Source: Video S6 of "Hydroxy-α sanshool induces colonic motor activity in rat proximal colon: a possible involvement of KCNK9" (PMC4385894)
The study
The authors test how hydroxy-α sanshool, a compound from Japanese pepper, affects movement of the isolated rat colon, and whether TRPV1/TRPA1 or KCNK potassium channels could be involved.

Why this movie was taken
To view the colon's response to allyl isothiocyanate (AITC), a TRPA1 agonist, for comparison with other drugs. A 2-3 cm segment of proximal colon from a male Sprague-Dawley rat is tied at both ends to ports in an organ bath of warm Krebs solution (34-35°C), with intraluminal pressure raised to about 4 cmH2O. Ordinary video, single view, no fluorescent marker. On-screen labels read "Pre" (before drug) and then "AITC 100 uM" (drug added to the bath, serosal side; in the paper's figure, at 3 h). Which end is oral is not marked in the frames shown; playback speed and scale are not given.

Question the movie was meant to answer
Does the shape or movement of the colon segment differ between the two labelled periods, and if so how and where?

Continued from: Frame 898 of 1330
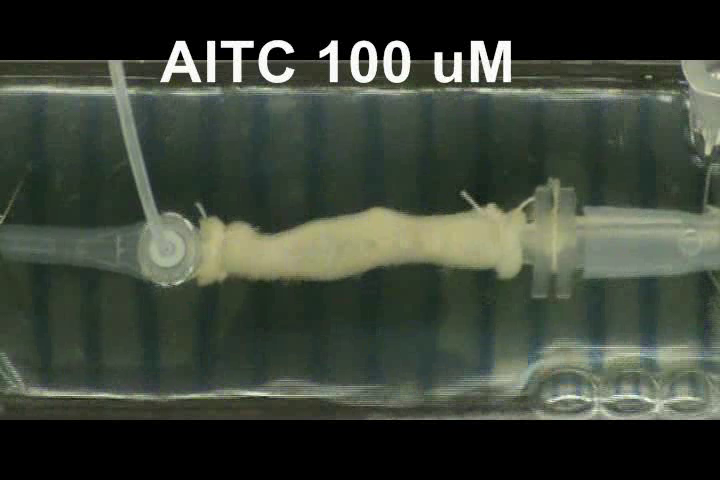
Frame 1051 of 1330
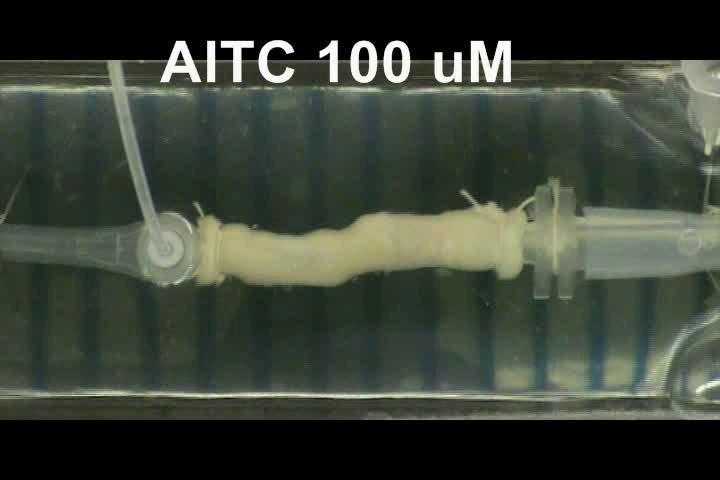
The third contraction in the AITC-labelled period leaves the unflanged end late and slowly. For about the first half of the interval its neck stays near the tie, deepening and easing with each ripple, about every 30 frames; at its sharpest it is a notch mainly on one margin. Muscle ahead still yields, so its wall bulges and thins to a larger greyish patch with faint oblique folds. The patch then fades and the bulge flattens as the narrowed band spreads over the unflanged side of the middle, while ripples cross it and the muscle nearest the tie relaxes.

By the end a mild narrowing, offset between the two margins, lies in mid-segment. It has probably arrived there as the contraction moved on, since the wall nearer the tie was narrow first and is now recovering; bending adds to the offset. The flanged stretch is slightly wider, consistent with receiving displaced fluid.

The first three necks became evident about 230 frames apart, the first interval being a minimum because of the cut. That could reflect regular pacing, though refilling-triggered reflexes could also repeat.

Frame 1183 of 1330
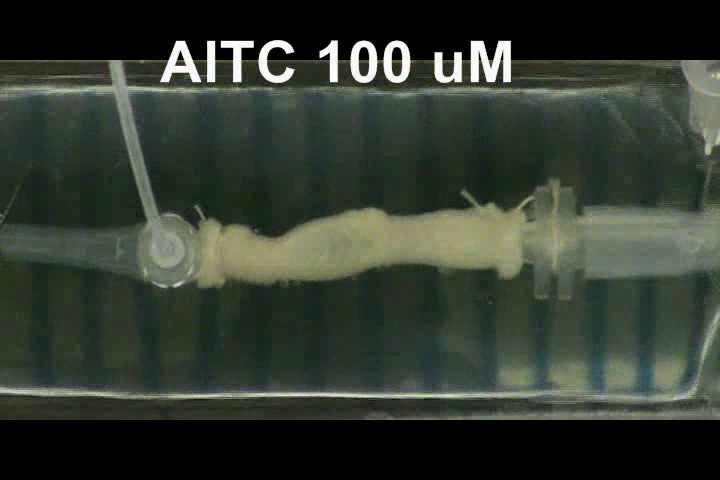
The third contraction first completes its passage. In the opening third of the interval the mid-segment narrowing deepens to about the calibre left by the earlier waves, then moves to the flanged side, where a band of muscle stays narrow. Behind it the middle relaxes; fluid pools there, and the greyish patch enlarges with faint oblique mucosal folds, as expected of a thinning wall.

Near the unflanged tie, one margin is indented briefly several times, about 30 frames apart. These are ripples running toward the flanged port, and each lets go again. Only near the end does a neck persist there, leaving a small pouch against the tie and starting a fourth contraction. Flow from both narrowed sides may help fill the middle.

This neck appears roughly 300 frames after the last, longer than the previous gap of about 230, so the slow rhythm is less regular than the ripples. Before drug, no clear second neck formed for a similar 300 frames or more, so these gaps give at most a weak hint that AITC shortened the cycle; one incomplete baseline cycle and a cut make it unsafe.

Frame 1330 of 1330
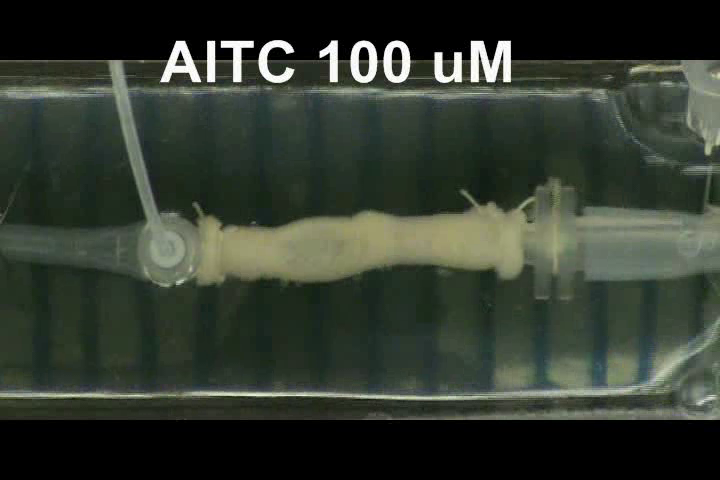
The fourth contraction travels toward the flanged port but loses depth as it goes. In the first third of the interval the notch near the tie holds and a patch of thin wall with oblique folds persists ahead of it. The notch then opens into a broad hollow while the opposite margin bows out, suggesting bending or uneven muscle tone. The middle narrows only slightly, less than in the earlier waves, while a band farther toward the flanged port stays tight and the flanged stretch narrows a little. Muscle behind relaxes and the greyish patch regrows toward the unflanged side as fluid pools there again. Ripples continue at the same pace.

This is the one wave that clearly weakens, and the movie may end before it finishes. Varying excitation, inhibition or outflow could contribute.

Overall, AITC does not visibly abolish propagation, stop the ripples or cause sustained contraction: the initiation site and direction match baseline, and three of four waves close the middle about as far as the pre-drug wave did. The segment never regains its first distension, but it was already poorly refilled before the drug, so no drug effect is established.

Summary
The isolated proximal colon moves fluid by alternating circular muscle contraction with relaxation and refilling, without brain or spinal input. Two rhythms overlap: slow propagating contractions, and shallow ripples about every 30 frames. Times are frame numbers, since playback speed is unknown.

Before drug, the relaxed middle is distended and its mucosal folds show through the thinned wall (frame 1). A contraction starting near the unflanged tie travels toward the flanged port (about frames 58-190) and roughly halves the middle's width. Ripples appear from about frame 150. The tube slowly refills, but by frame 385 the middle is only about two thirds as wide as at its fullest. A pipette-like object enters at frame 388, and recording is almost certainly cut between frames 400 and 403.

In the AITC-labelled period, lasting necks form near the same tie by frame 403 and near frames 634, 865 and 1171. The first three contractions each narrow the middle to about the pre-drug post-wave calibre (near frames 565, 787 and 1080); the fourth is shallower and may be unfinished at frame 1330.

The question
The movie answers this partly. Initiation site and direction match baseline, and AITC causes no visible sustained contraction or paralysis. Shape differs clearly in one respect: the middle never regains the distension of frame 1 (at most about three quarters of its peak width), so average width varies by about a tenth, against about a third before drug. That poor refilling began before the drug. Ripple rate is unchanged, but ripples near the initiation site become up to two or three times deeper and run toward the flanged port. With one complete pre-drug wave, a cut and no vehicle control, none of this can be attributed to AITC.

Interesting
1. Ripples keep their rate across the drug label while slow waves vary, which suggests separate drives. In rat colon, ripples match the slow waves of interstitial cells of Cajal beneath the circular muscle and survive nerve block, whereas the large contractions need enteric nerves (PMC3618275). The same study's lidocaine movie fits: ripples persist when the large contractions are lost. I am confident of the ripples, less so of their deepening, which could follow lower tone. Calcium imaging with tetrodotoxin and AITC would test it.

2. Contractions vary in how far they close the tube, but so do undrugged ones: in the study's control movie, six begin at one end, about once a minute by its scale bar, and only two reach the far side. Fluctuating excitation, inhibition or outflow could explain this. Pressure and outflow recording, with nitric oxide synthase or cholinergic blockade, would help.

3. AITC could act in opposite ways. In mouse colon, TRPA1 occurs on several enteric neuron types, and 100 µM AITC suppressed motor complexes irreversibly, an effect not prevented by a TRPA1 blocker (PMC7267031); in dogs, AITC in the lumen increased colonic motility (PMC4471319). Here motility continues over a short, undated stretch of exposure. Long recordings with vehicle, TRPA1 blockade, and luminal versus serosal delivery would separate these.

